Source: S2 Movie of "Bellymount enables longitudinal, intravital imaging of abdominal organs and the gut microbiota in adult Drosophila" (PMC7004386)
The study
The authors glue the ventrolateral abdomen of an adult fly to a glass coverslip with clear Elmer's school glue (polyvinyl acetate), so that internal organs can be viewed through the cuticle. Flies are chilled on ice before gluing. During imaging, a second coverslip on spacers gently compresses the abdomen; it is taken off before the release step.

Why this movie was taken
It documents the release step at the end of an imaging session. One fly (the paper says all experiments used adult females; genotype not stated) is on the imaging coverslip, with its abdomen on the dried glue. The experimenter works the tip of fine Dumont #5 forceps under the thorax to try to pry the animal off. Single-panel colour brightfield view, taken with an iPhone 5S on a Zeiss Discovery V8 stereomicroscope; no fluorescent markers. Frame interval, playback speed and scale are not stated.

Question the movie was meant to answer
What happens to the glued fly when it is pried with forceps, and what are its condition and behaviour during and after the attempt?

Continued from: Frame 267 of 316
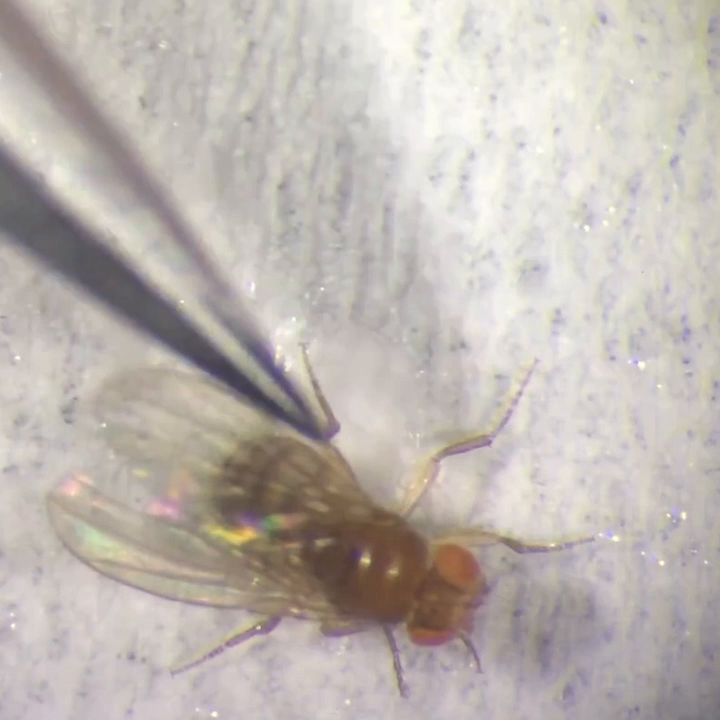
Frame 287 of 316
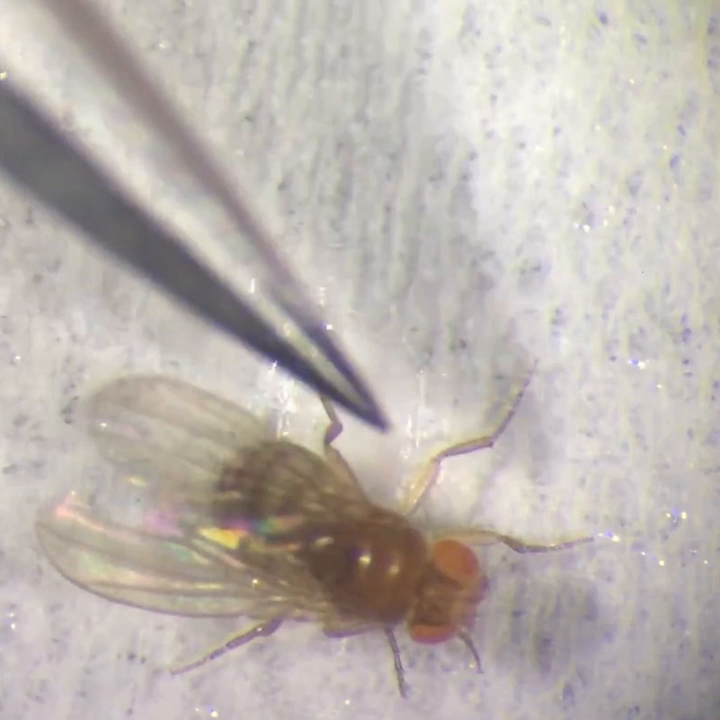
The fly keeps all visible feet planted through what is probably real contact, but her far wing slowly opens. The forceps advance over the base of the near wing and the front of her abdomen, then draw back past the hind leg. As they advance, the near blade flashes with iridescence and fades, and it sharpens again near its old place when they leave, as if the metal tilted the wing and let it spring back at its hinge.

The far wing behaves differently. It swings outward by about 8° in steps while head and thorax barely shift, and it stays open after the metal has left the near blade and abdomen. During the earlier withdrawal the same wing drifted back. A passive push should relax in the same way, so her own hinge muscles are probably holding it, although strain trapped in the thorax cannot be excluded.

Contact makes hovering metal a weaker explanation for her still legs. Wing bristles and campaniform sensilla (strain sensors) should have fired, so freezing, fatigue or injury probably holds back a kick or step. The glints near her hind foot change as the metal moves; dried glue would glint this way too, so the foot may still be caught. Her upper abdomen shows no leakage.

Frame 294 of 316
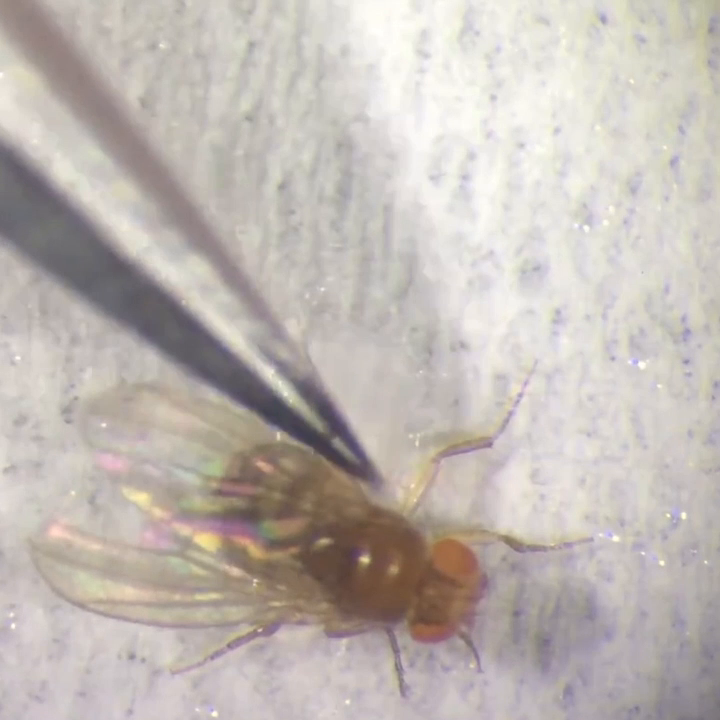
The fly's legs still give no answer as the forceps press in again, but her far wing opens further. The tip moves past the hind leg to the flank just behind the thorax. As it arrives, the near blade swings slightly inward over the abdomen and the far blade swings outward by about another 4°, both away from the metal, while head and thorax hardly move. The altered iridescence, which depends on viewing angle across the thin wing membrane, supports a real tilt.

The near blade's inward swing fits a direct push. The far blade starts from the open position it kept after the last withdrawal, so a push alone explains it less well. Hinge muscles may be opening that wing in response to the touch, though a force passed across the flexible thorax can't be excluded. The visible feet stay planted, so a second probable contact evokes no kick or step. Freezing, fatigue and injury all remain possible, but a slow wing response would argue against loss of muscle power. The forceps now hide the near hind leg and part of the flank; the rest of the abdomen shows no leak.

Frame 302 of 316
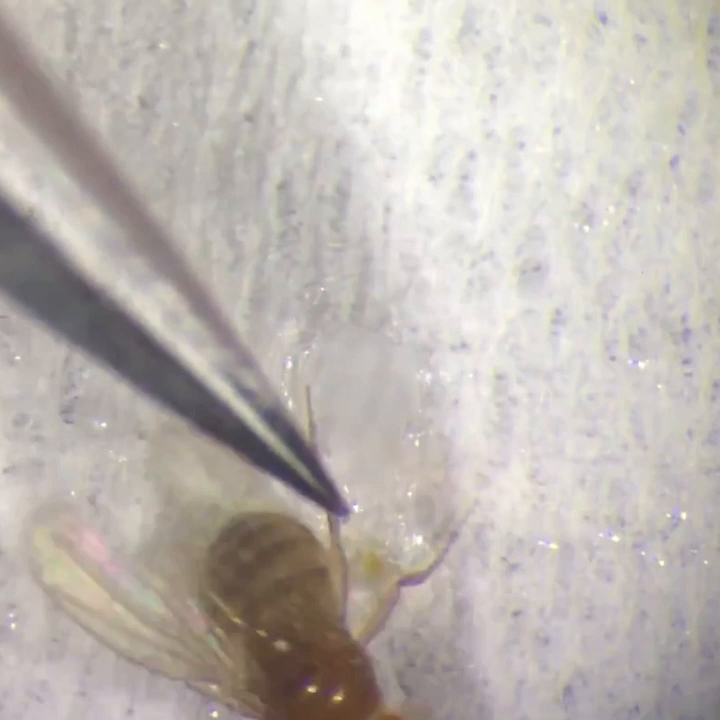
The fly breaks her stillness and escapes. Her far wing first opens a little further while head and feet stay put; then she lurches in about one frame, blurring, turns her head away from the metal and moves off more slowly until it leaves view. The tip advances far less than she does, so her own legs probably drive this, perhaps as an escape triggered by accumulating touch; a push may have started it. Forward legs change position as she goes, suggesting stepping, while the wings stay parted without sustained flapping. The slow opening of that wing before the lurch could be early preparation to flee.

Her abdomen travels with her and the yellow deposit is uncovered and stays put, which confirms that the abdominal bond has given way. One hind leg trails straight, its foot still beside the glistening material at first, then sliding toward her in the last step. That supports the earlier suspicion of a foot caught in glue, now yielding, though the tip crosses this leg and could be pinning it.

The quick lurch makes freezing more likely than serious fatigue or injury. Her upper abdomen is rounded, with no visible leak.

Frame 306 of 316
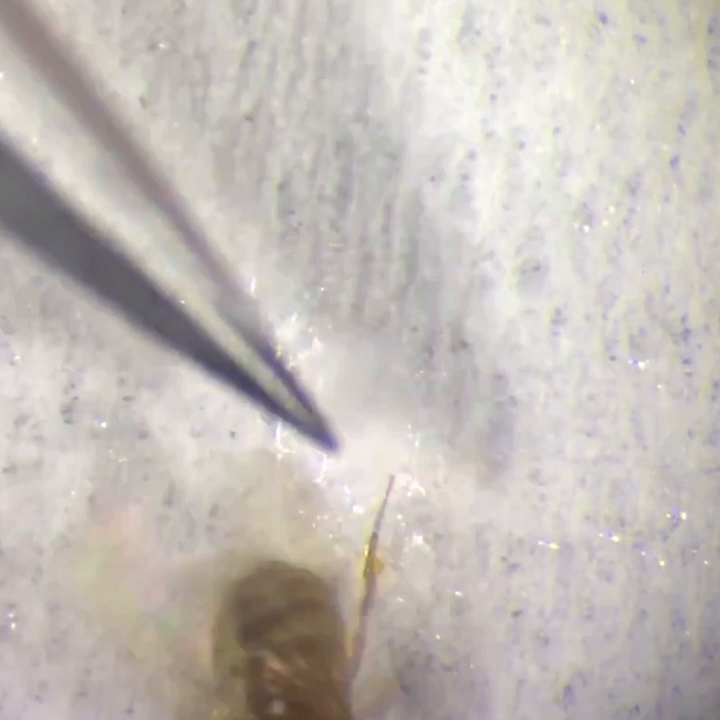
The fly keeps working to get away, using one hind leg as a prop and, at the end, probably her wings. As the forceps ease back, the trailing hind foot swings clear of its old spot and settles beside the yellow deposit. Whether it was held by glue or by the metal, it is no longer held there. It then stays put while the thorax draws ahead and the knee opens, as in a stance leg pushing the body forward, though fresh sticking isn't excluded. The leg ahead of it sweeps in and out, so the legs still alternate between support and swing.

Progress nearly stalls, then in the last frame both wings smear and fade while that hind leg stays sharp. The abdomen blurs less, so wing motion, perhaps a flick or attempted take-off, is likelier than defocus alone, but one frame cannot establish wingbeats. Her abdomen remains rounded, without visible leakage.

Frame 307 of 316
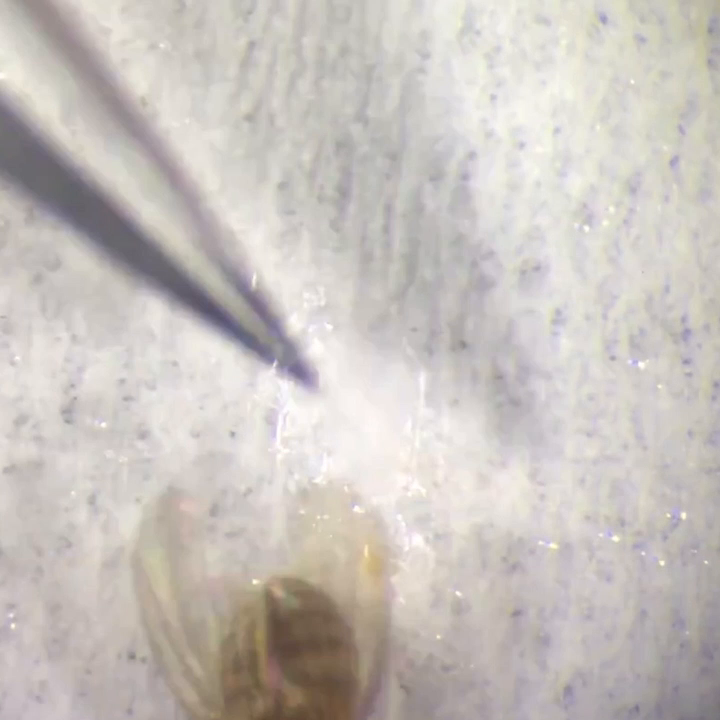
The fly's wing burst is over within a frame, and her last planted hind foot has let go. Both blades, smeared a moment ago, are now sharp and spread on either side of the abdomen. Because fly wings beat about 200 times a second in other work, sustained flight should have kept them blurred at ordinary video rates, so this was probably a flick, a very short flutter or a failed take-off. Her hinge muscles can therefore probably move both wings and settle them again, though working power muscles, and so flight, remain unproven.

The long hind leg no longer lies beside the yellow deposit. The deposit shows through the transparent wing, so the blade alone would not hide the leg; it has probably been pulled in to step or push. This weakens the idea of fresh sticking.

Her abdomen moves only slightly farther away as the forceps withdraw, so she gains little ground. Its visible banded surface shows no leakage.

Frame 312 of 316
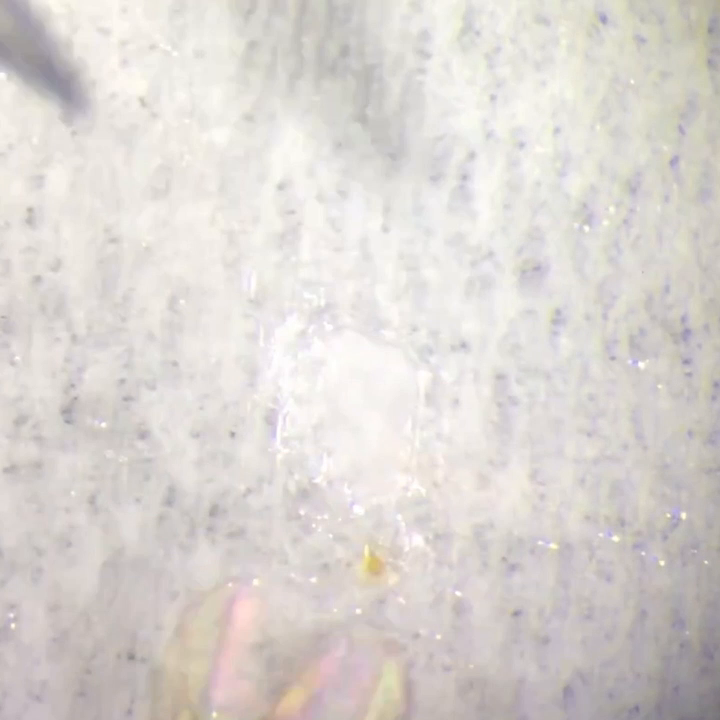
The fly now walks off under her own power. The forceps draw back in the opposite direction, so no push can explain her progress, and release from the glue is now well supported. She moves unevenly: a slow start, a quick advance, a slower step, then another advance that carries her abdomen out of view. A hind leg holds its foot beside her for about two frames while the body moves past, then the foot shifts and disappears. This looks like stance followed by swing, with leg motor neurons again timing support and stepping, although the full gait can't be seen.

Her wings stay sharp and spread, changing only in tilt and iridescence, so she is not flying.

The uncovered glue keeps a smooth oval patch, probably an imprint of her abdomen. It shows no dark cuticle or obvious tissue, so the bond probably failed between glue and cuticle rather than by tearing the body wall. Clear hemolymph could go unseen, and her underside has never been shown.

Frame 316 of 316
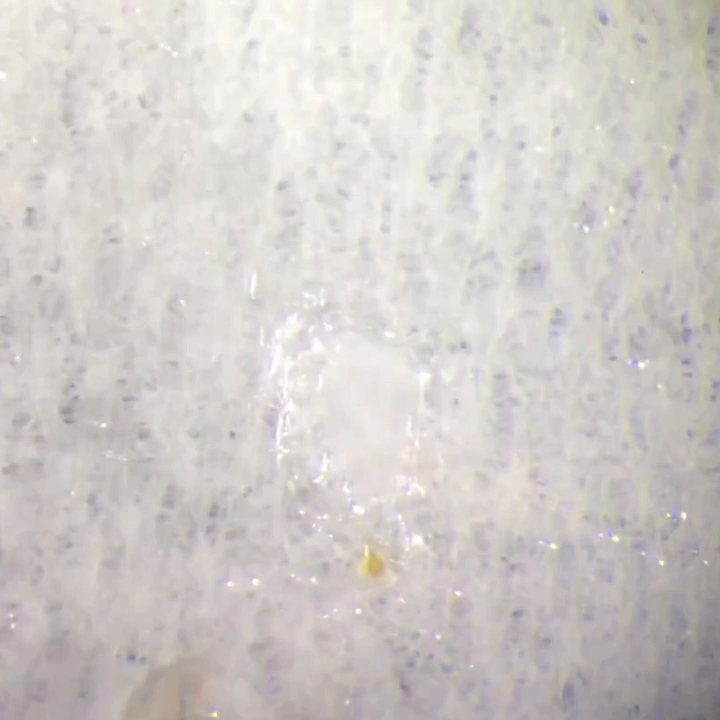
The fly keeps walking away after the forceps have gone, so her thoracic motor circuits sustain the movement without a fresh touch. She is now visible only by her wings, which advance, pause for about a frame, then move on with a slight sideways swing until a single wing tip remains. The stop-start pace matches her earlier bouts and probably reflects stepping, though her legs are out of view. In the last frame the remaining blade loses its iridescence and dims, more likely a change of tilt or focus than a wingbeat, so flight remains untested.

The vacated glue keeps its smooth imprint, with no dark cuticle, obvious tissue or spreading pool, and no wet trail follows her. This again favours failure between glue and cuticle, although a small clear leak or an underside wound could be missed. The unchanged yellow deposit still fits excreta. She therefore survives release awake and mobile; longer-term health lies beyond this movie.

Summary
The adult fly is tethered by glued abdominal cuticle, while her flexible waist, legs and thoracic motor circuits remain free to work. Times are frame numbers, because the frame interval is unknown. Before any forceps appear (1–58) she kicks with mismatched leg timing, but the glue holds; a shadow sweeps over her at 57 without a clear change in the kicking. As the tip approaches (98–121) she bends and turns, mostly before visible contact. Prying then levers her thorax up and rolls her (122–153), with one hind foot planted on the deposit from about 139. At 162 she lurches, and by 171 she is back-up with her legs spread. At 188 a smooth patch lies bare where her abdomen was held, so the main bond had broken by then; a hind foot may have stayed stuck. She keeps her feet, head and thorax still even through probable contact (188–294), but her far wing opens in steps from about 272, reaching roughly 16° by 297. She lurches free at 298, with a brief wing burst at 306, then walks off unevenly and has nearly left view by 316.

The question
Prying frees the fly, and she leaves awake and walking. The movie answers this clearly for release and short-term mobility: the abdomen stays beside the deposit through about 161, probably detaches in the lurch at 162–163, lies off its imprint at 188, and is carried away by her own legs at 298–316. It answers only partly for condition. Her visible abdominal wall stays rounded without leakage, and the bare imprint holds no dark cuticle or obvious tissue, but her glued underside is never shown and clear hemolymph could be missed. Flight, feeding, egg laying and later survival are untested, and this is one fly.

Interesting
First, she turned away from the forceps before visible contact (121), yet kept her legs still through probable contact after release (188–294), then bolted (298). This may be freezing that gives way to escape; in other work flies facing a looming object freeze or flee, and freezing needs the descending neurons DNp09 (PMC6135764). Confidence is moderate, since a stuck foot or fatigue could contribute. Repeating controlled touches in glued and never-glued flies, with DNp09 silenced, would test it.

Second, her far wing opened in steps before she bolted (272–297) and did not close when the metal drew back (283–289), although it had drifted back during an earlier withdrawal (174–184). Her hinge muscles may have been preparing to flee while her legs stayed still. Confidence is low to moderate, because strain from the forceps could also hold the wing open. Her other wing events, a possible flick (122) and a brief burst (306), led to no take-off. Recording wing-hinge muscles during controlled touch, with high-speed video and flight tests after release, would separate these.

Third, the abdomen left a smooth imprint with no dark cuticle. The bond probably fails at the waxy cuticle surface, which might strip some waterproofing lipid. The failure site is fairly likely; lipid loss is a guess. Electron microscopy and hydrocarbon analysis of the imprint, plus desiccation assays, would test it.

